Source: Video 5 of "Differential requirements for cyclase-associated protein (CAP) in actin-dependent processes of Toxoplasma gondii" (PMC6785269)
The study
The authors delete cyclase-associated protein (CAP), a predicted regulator of actin, in the parasite Toxoplasma gondii (RH strain tachyzoites), put back the whole protein or single isoforms, and test processes that may depend on actin. Parasites grow inside human foreskin fibroblasts, within a parasitophorous vacuole.

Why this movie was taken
It is a FRAP (fluorescence recovery after photobleaching) recording of the wild-type-complemented line (∆CAP with a wild-type CAP copy added back), used as the control. The parasites express mCherry, shown in grey; host cells are not labelled. Vacuoles with eight parasites were chosen, about 20 h after inoculation. One parasite was bleached with a 561 nm laser at 3 s, after three pre-bleach images. Single-panel live confocal movie at 37°C, one image per second for about 2 min; the printed clock is minutes:seconds (00:00 to 01:59). Scale bar 5 µm.

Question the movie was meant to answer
After one parasite is bleached, how does mCherry fluorescence behave over time in that parasite and in the others in the vacuole?

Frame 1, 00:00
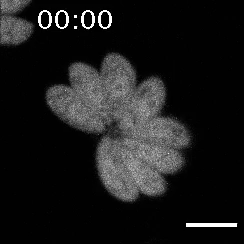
Eight *Toxoplasma* tachyzoites sit in one parasitophorous vacuole inside an unlabelled fibroblast, arranged as a rosette with their tapered bodies converging on a common centre. Eight fits three rounds of endodyogeny, in which two daughters form inside each mother. From other work, daughters stay joined at their basal ends through the residual body, a remnant of the mother cell, with apical ends facing outward. These narrow cytoplasmic bridges let soluble proteins pass between siblings, and keeping them depends on actin (PMC5375643), a formin (PMC6372287) and myosins (PMC5477499). That is why losing CAP, which is predicted to control actin turnover, might affect them; here the wild-type copy has been restored.

mCherry fills each parasite and probably behaves as a freely diffusing soluble protein. A faintly brighter mid-body zone, around a small dark spot, is probably the nucleus with its nucleolus, so mCherry enters the nucleus too. Bleaching one parasite will therefore test whether it shares cytoplasm: recovery paired with loss in siblings would point to exchange, since new synthesis is too slow to matter much in two minutes.

Before the bleach the eight are not quite equal: three neighbours on one side of the rosette are about 10 to 20% brighter than the other five, perhaps because more of their thickness lies in focus. Each parasite must therefore be compared with its own starting level. The bridges cannot be resolved, so this frame does not show who is connected. Parasites at the field's edge probably belong to a separate vacuole and offer an unconnected reference.

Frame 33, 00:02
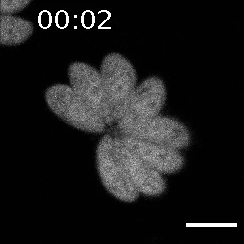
The vacuole is at steady state: over the three pre-bleach images, all eight tachyzoites keep their mCherry level, shape and place in the rosette, with only pixel noise differing between frames. The parasites are not gliding or visibly pulling apart, so later brightness changes should be easy to assign to individual cells. Imaging alone causes no obvious fading in these siblings or in the neighbouring parasites at the field's edge.

This stability says nothing yet about whether the siblings are connected. If mCherry is at about the same concentration on both sides of a cytoplasmic bridge, molecules diffusing each way cancel out, so joined and sealed parasites would look the same. Bleaching one parasite, due at 3 s, will break that balance by creating a steep gradient of fluorescent protein, which would make any exchange visible as net flow.

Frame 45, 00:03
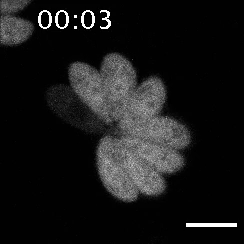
The laser has destroyed most of the fluorescence in one tachyzoite, at the open end of the rosette's arc, creating a steep gradient of fluorescent mCherry between it and its siblings. The protein itself should still be there, only dark, and the parasite keeps its outline and position, so the drop reflects bleaching rather than lysis or leakage.

The two compartments already differ: the cytoplasm keeps about 31% of its starting level from apical to basal end, while the mid-body zone, probably the nucleus, keeps only about 14%, although it was the brighter of the two before. Either the nucleus was bleached harder, or some fluorescent mCherry entered the cytoplasm before this image was complete and has not yet crossed the nuclear pores.

The adjacent sibling has lost only about 4%, through stray laser light or early exchange, and none of the other six has clearly dimmed. Any bridge must therefore be far more restrictive than the cytoplasm inside one parasite. One frame after the bleach cannot separate a narrow open connection from a closed one; the coming recovery, or its absence, can.

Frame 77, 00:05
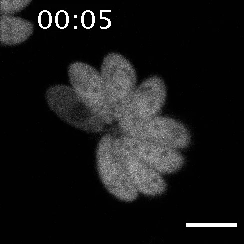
Fluorescent mCherry is already flowing back into the bleached tachyzoite, so it is almost certainly joined to at least one sibling by an open cytoplasmic bridge. Its cytoplasm climbs from about 31% to 53% of its starting level in two seconds, far too fast for new synthesis and maturation of mCherry; in other work a vacuole bleached as a whole regained nothing in three minutes (PMC6372287). Apical and basal cytoplasm rise nearly together, suggesting that the bridge limits entry while mixing inside the cell is quick.

A rounded region in the middle of the parasite lags, rising only from about 14% to 24%. This is probably the nucleus: before the bleach it was brighter than the cytoplasm, so mCherry normally occupies it, but the bleached pool inside must exchange through nuclear pores, a second and slower barrier. The lag also argues against mCherry simply returning from a reversible dark state, which should brighten both compartments alike.

The supply is beginning to show as small losses. The adjacent sibling and the parasite at the opposite open end of the arc are each about 4 to 5% below their starting levels, and the others about 1 to 3%. No single donor stands out, and the smallest of these losses are close to noise.

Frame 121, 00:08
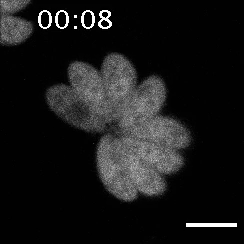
The bleached tachyzoite keeps filling with fluorescent mCherry, and the donors now include siblings all around the rosette. As its cytoplasm rises from about 53% to 70% of the starting level between 5 and 8 s, the parasite at the opposite open end of the arc drops fastest, to about 92%. The adjacent sibling falls to about 94%, and the other five to about 96 to 98%. The neighbouring vacuole shows no matching loss. This widespread loss paired with gain supports exchange through basal bridges better than mCherry reactivating in place or general imaging fade.

The fastest donor shares no long border with the bleached cell; the two come together only at their basal ends, beside the centre of the rosette. Exchange therefore follows the basal connections and not side-to-side contact. These two may have the shortest or widest link, perhaps as recent sisters, but lineage is not visible.

The presumed nucleus of the bleached parasite still lags as a dark disc. The siblings' nuclear zones, slightly brighter than cytoplasm from the start, may be losing mCherry a little later than the cytoplasm does, but this is close to noise.

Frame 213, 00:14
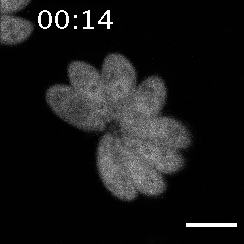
Cytoplasmic mCherry is approaching balance across the rosette. The bleached cell's cytoplasm rises from about 70% to 82% of its starting level between 8 and 14 s and is now about a tenth dimmer than the adjacent sibling's. Net flow should slow as this gradient shrinks, even with the bridges still open.

All seven siblings are paying for the recovery. Each is now about 5 to 9% below its own starting level, with the parasite at the opposite open end of the arc ahead and the rest converging. The parasites across the rosette still look brighter, but they did before the bleach; in proportion they have given up as much as the bleached cell's near neighbours. The pool being shared therefore appears to span the whole vacuole.

The presumed nucleus of the bleached cell is catching up: its dark disc fades gradually to a faint shadow. mCherry is small enough to diffuse passively through nuclear pores, so a delay of seconds behind the cytoplasm fits entry through that second barrier. The siblings show a hint of the converse, with nuclei about 2% behind the cytoplasm in their loss, averaged over the seven. Their brighter nuclear zones are otherwise ordinary, having been present before the bleach.

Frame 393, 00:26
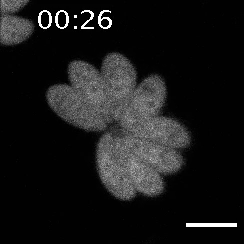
The bleached tachyzoite has almost levelled with its siblings, and exchange has slowed as the driving gradient has run down. Its cytoplasm gains only a little between 14 and 26 s, from about 82% to 87% of its starting level, after most of the recovery came in the first ten seconds or so.

Its presumed nucleus matches the surrounding cytoplasm by about 20 to 22 s, so the dark disc disappears. That is not yet balance: before the bleach the nucleus was about 17% brighter than the cytoplasm, probably because it holds fewer organelles that exclude mCherry. By 26 s it has only just risen above the cytoplasm, so mCherry is still entering through the nuclear pores.

The seven siblings keep converging. All now sit about 7 to 10% below their own starting levels, those across the rosette as much as those beside the bleached cell. The difference in brightness between the two sides is the same in proportion as before the bleach, so it does not mark a boundary to exchange. This fits a vacuole in which every parasite is connected, directly or through others.

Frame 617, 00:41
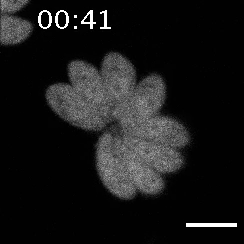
The eight tachyzoites are now close to diffusive balance. From 26 to 41 s the bleached cell's cytoplasm gains only about 2% of its starting level and settles near 89%, while all seven siblings have come down to about 89 to 92% of theirs. Gain and losses have met at one common fraction, as expected if a single bleached cell's deficit is spread over the whole vacuole. The bridges need not have closed: mCherry can still cross both ways without net flow once its concentrations match.

The bleached cell's presumed nucleus is completing the slower adjustment. It rises from barely brighter than the cytoplasm to about 15% brighter, close to its excess before the bleach. The siblings' nuclear zones also remain a little brighter than their cytoplasm, which is their ordinary state, and any delayed release from them is no longer detectable.

The parasites across the rosette still look brighter, by the same proportion as before the bleach, so this difference is not evidence that they were left out.

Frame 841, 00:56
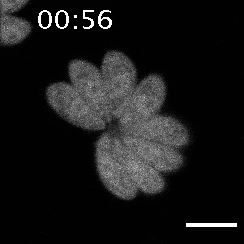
The eight tachyzoites have settled into a plateau, with little net movement of mCherry between them from 41 to 56 s. The bleached parasite holds about 89 to 90% of its starting level and the siblings about 87 to 91% of theirs, so fluorescent and bleached molecules are probably well mixed across the vacuole. The plateau cannot show whether the bridges are still open, because balanced traffic through them would look the same.

The parasites across the rosette stay somewhat brighter, but this only repeats the pattern present before the bleach. If their mCherry is mixed with the rest, their extra brightness probably comes from thickness or focal depth and not from concentration.

The bleached cell's presumed nucleus has regained its usual excess of nearly a fifth over the cytoplasm. Nuclear refilling has thus taken about 40 s, clearly longer than the cytoplasm needed. The mid-body zones in the siblings are the same ordinary nuclear contrast, from a space free of organelles.

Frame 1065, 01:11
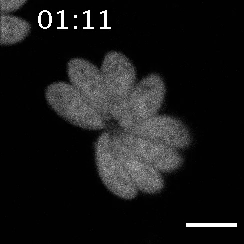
The vacuole stays at its plateau: from 56 to 71 s, no tachyzoite gains or loses more than about 1% of its starting mCherry signal.

The common level is informative. The bleach left one parasite with about a quarter of its fluorescence and so removed roughly a tenth of the vacuole's total. If that parasite had shared with only three siblings of similar volume, those four would settle a little below 82% while the other four stayed near 100%; sharing among all eight would bring every parasite to about 90%. The bleached parasite and its siblings now lie at about 86 to 91%, with no difference in fractional loss between near and far sides. Sharing among all eight therefore fits and a closed group of four does not, allowing for a few percent from imaging fade and focus.

The mid-body zones, probably nuclei, keep their ordinary slight excess and no longer report net nuclear exchange. The parasites shift only slightly and keep their basal ends gathered at the centre, so nothing suggests that the rosette is breaking apart. Whether the bridges remain open is still untested.

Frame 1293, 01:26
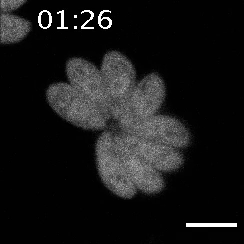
The vacuole remains at its plateau: from 71 to 86 s the bleached tachyzoite and its seven siblings stay near the same fraction of their starting levels, about 87 to 91%, and no cell shows a clear further gain or loss of mCherry. With the whole rosette at one level, there is no gradient left to drive net flow. The greater brightness across the rosette persists because it was there from the beginning.

In the second and third siblings from the bleached cell, a mid-body zone with a small dark centre is easy to see at several moments between 81 and 86 s. This fits a nucleus around a nucleolus that excludes mCherry. The zone is a steady feature whose visibility in single images varies with noise: its brightness relative to the cytoplasm has changed little since before the bleach, so it is ordinary nuclear structure and not leftover exchange.

The parasites only shift slightly and their basal ends stay gathered, so the rosette remains organised.

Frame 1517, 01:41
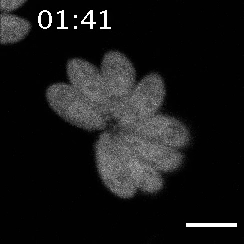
The vacuole shows no substantial change from 86 to 101 s. The bleached tachyzoite and its siblings keep nearly equal fractions of their starting mCherry, with slight declines of about 1 to 2% in a few cells that imaging fade or focus drift could explain. The nuclear zones persist with no lasting trend, their visibility varying from image to image with noise.

The basal ends remain gathered around a small dim area, at about 40% of the parasites' brightness as it was before the bleach. A residual body filled with shared cytoplasm and fully in focus should be brighter, so this gap is probably vacuole lumen blurred by light from the cells around it, or a residual body lying out of the focal plane. The bridges may run beside it.

The outlines of the parasites across the rosette shift slightly where they overlap, probably from small tilting or focus drift. This vacuole therefore shows that parasites with restored wild-type CAP can share cytoplasm quickly, apparently among all eight; whether that requires CAP depends on comparison with the deletion line.

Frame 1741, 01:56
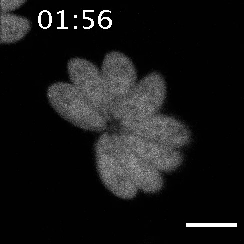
The vacuole is much as it has been for over a minute: from 101 to 116 s no tachyzoite shows a clear gain or loss of mCherry. The bleached parasite is at about 90% of its starting level and the siblings at about 85 to 90% of theirs, so the deficit stays spread across the rosette. The nuclear zones again show no trend.

The small central area between the basal ends is a rounded, faintly fluorescent patch, dimmer than the parasites but above the background outside the vacuole, as it has been throughout. A blurred gap between two neighbouring apical ends is about as bright, which favours space lit by the surrounding cells, but a residual body partly out of focus remains possible.

Balance among the eight hides whether their bridges are still open. Bleaching a second parasite would test that, and repeating it around the rosette would show which pairs exchange fastest.

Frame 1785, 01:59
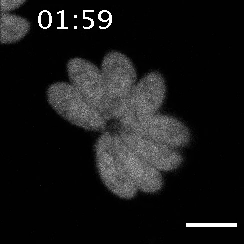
The vacuole ends the recording still balanced: over these last three seconds no tachyzoite gains or loses mCherry beyond noise. Nuclear zones and basal outlines flicker without a trend, and the central patch stays dimmer than the parasites, so it remains undecided between vacuole lumen and an out-of-focus residual body.

Across the movie, the bleached cell refilled to about 90% of its starting level while all seven siblings fell to about 85 to 90% of theirs. This is best explained by mCherry diffusing through open cytoplasmic bridges until one cell's loss was spread over the vacuole. The parasites across the rosette still look a little brighter, as they did before the bleach. Parasites with restored wild-type CAP therefore can share cytoplasm within seconds, and the sharing appears to reach all eight, though at different speeds. This control alone cannot show that CAP is needed for that sharing.

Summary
Eight *Toxoplasma* tachyzoites form a rosette with their basal ends together. From other work, daughters stay joined there by cytoplasmic bridges through the residual body, and keeping these bridges depends on actin (PMC5375643, PMC6372287). With mCherry steady in all eight (0–2 s), any exchange would be invisible. Bleaching one parasite at 3 s left its cytoplasm at about 31% and its presumed nucleus at about 14% of their starting levels, without disturbing its shape. The cytoplasm refilled along its whole length with a time constant of about 5 s, so entry is probably limited by the bridge and not by mixing inside the cell. The nucleus lagged (about 13 s): it matched the cytoplasm by 20–22 s and regained its normal slight excess only by about 40–50 s. All seven siblings dimmed meanwhile, first the parasite at the opposite open end of the arc (about 3 s), the others mostly over 10–20 s. By about 40 s all eight had met near 90% of their own starting levels, and they stayed close to that until 1:59. The bridges themselves were never resolved, so connection is inferred from paired gain and loss.

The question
The bleached parasite makes most of its recovery within about ten seconds and levels off near 90% of its starting mCherry by about 40 s. Every other parasite in the vacuole loses about 10% (85–90% left at the end), on both sides of the rosette, while the neighbouring vacuole shows no comparable sustained loss. The bleach removed roughly a tenth of the vacuole's fluorescence, so one common level near 90% is what sharing among all eight predicts. The movie answers clearly for the bleached parasite and well for the siblings as a group. Differences of a few percent between siblings are less secure, because of imaging fade and slight focus drift, and the plateau cannot show whether bridges remain open. As a control, it shows sharing with wild-type CAP restored, not that CAP is required. In the companion ∆CAP recording the bleached parasite recovers slowly, to about 65%, and only one sibling clearly dims; one vacuole of each cannot establish how typical that is.

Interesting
The fastest donor is the parasite at the other end of the arc, which meets the bleached cell only at the basal ends. Speed of sharing may follow the branching of the bridges, perhaps by lineage, and not side contact. I am fairly confident that it dims first and unsure why. Bleaching each parasite in turn would map the fast pairs; filming the divisions first would test lineage.

The presumed nucleus refills after the cytoplasm, so nuclear pores probably make a second barrier in series with the bridge. I am confident of the lag in the bleached cell; the siblings' nuclei may empty about 2% late, which is weak evidence. A nuclear marker and a larger fluorescent protein, which should lag more, would test it.

The area between the basal ends stays at about 40% of the parasites' brightness before and after the bleach. It may be vacuole lumen lit by the cells around it, with bridges running beside it, or a residual body out of focus. I cannot decide; z-stacks with membrane and actin markers, or electron microscopy, could.

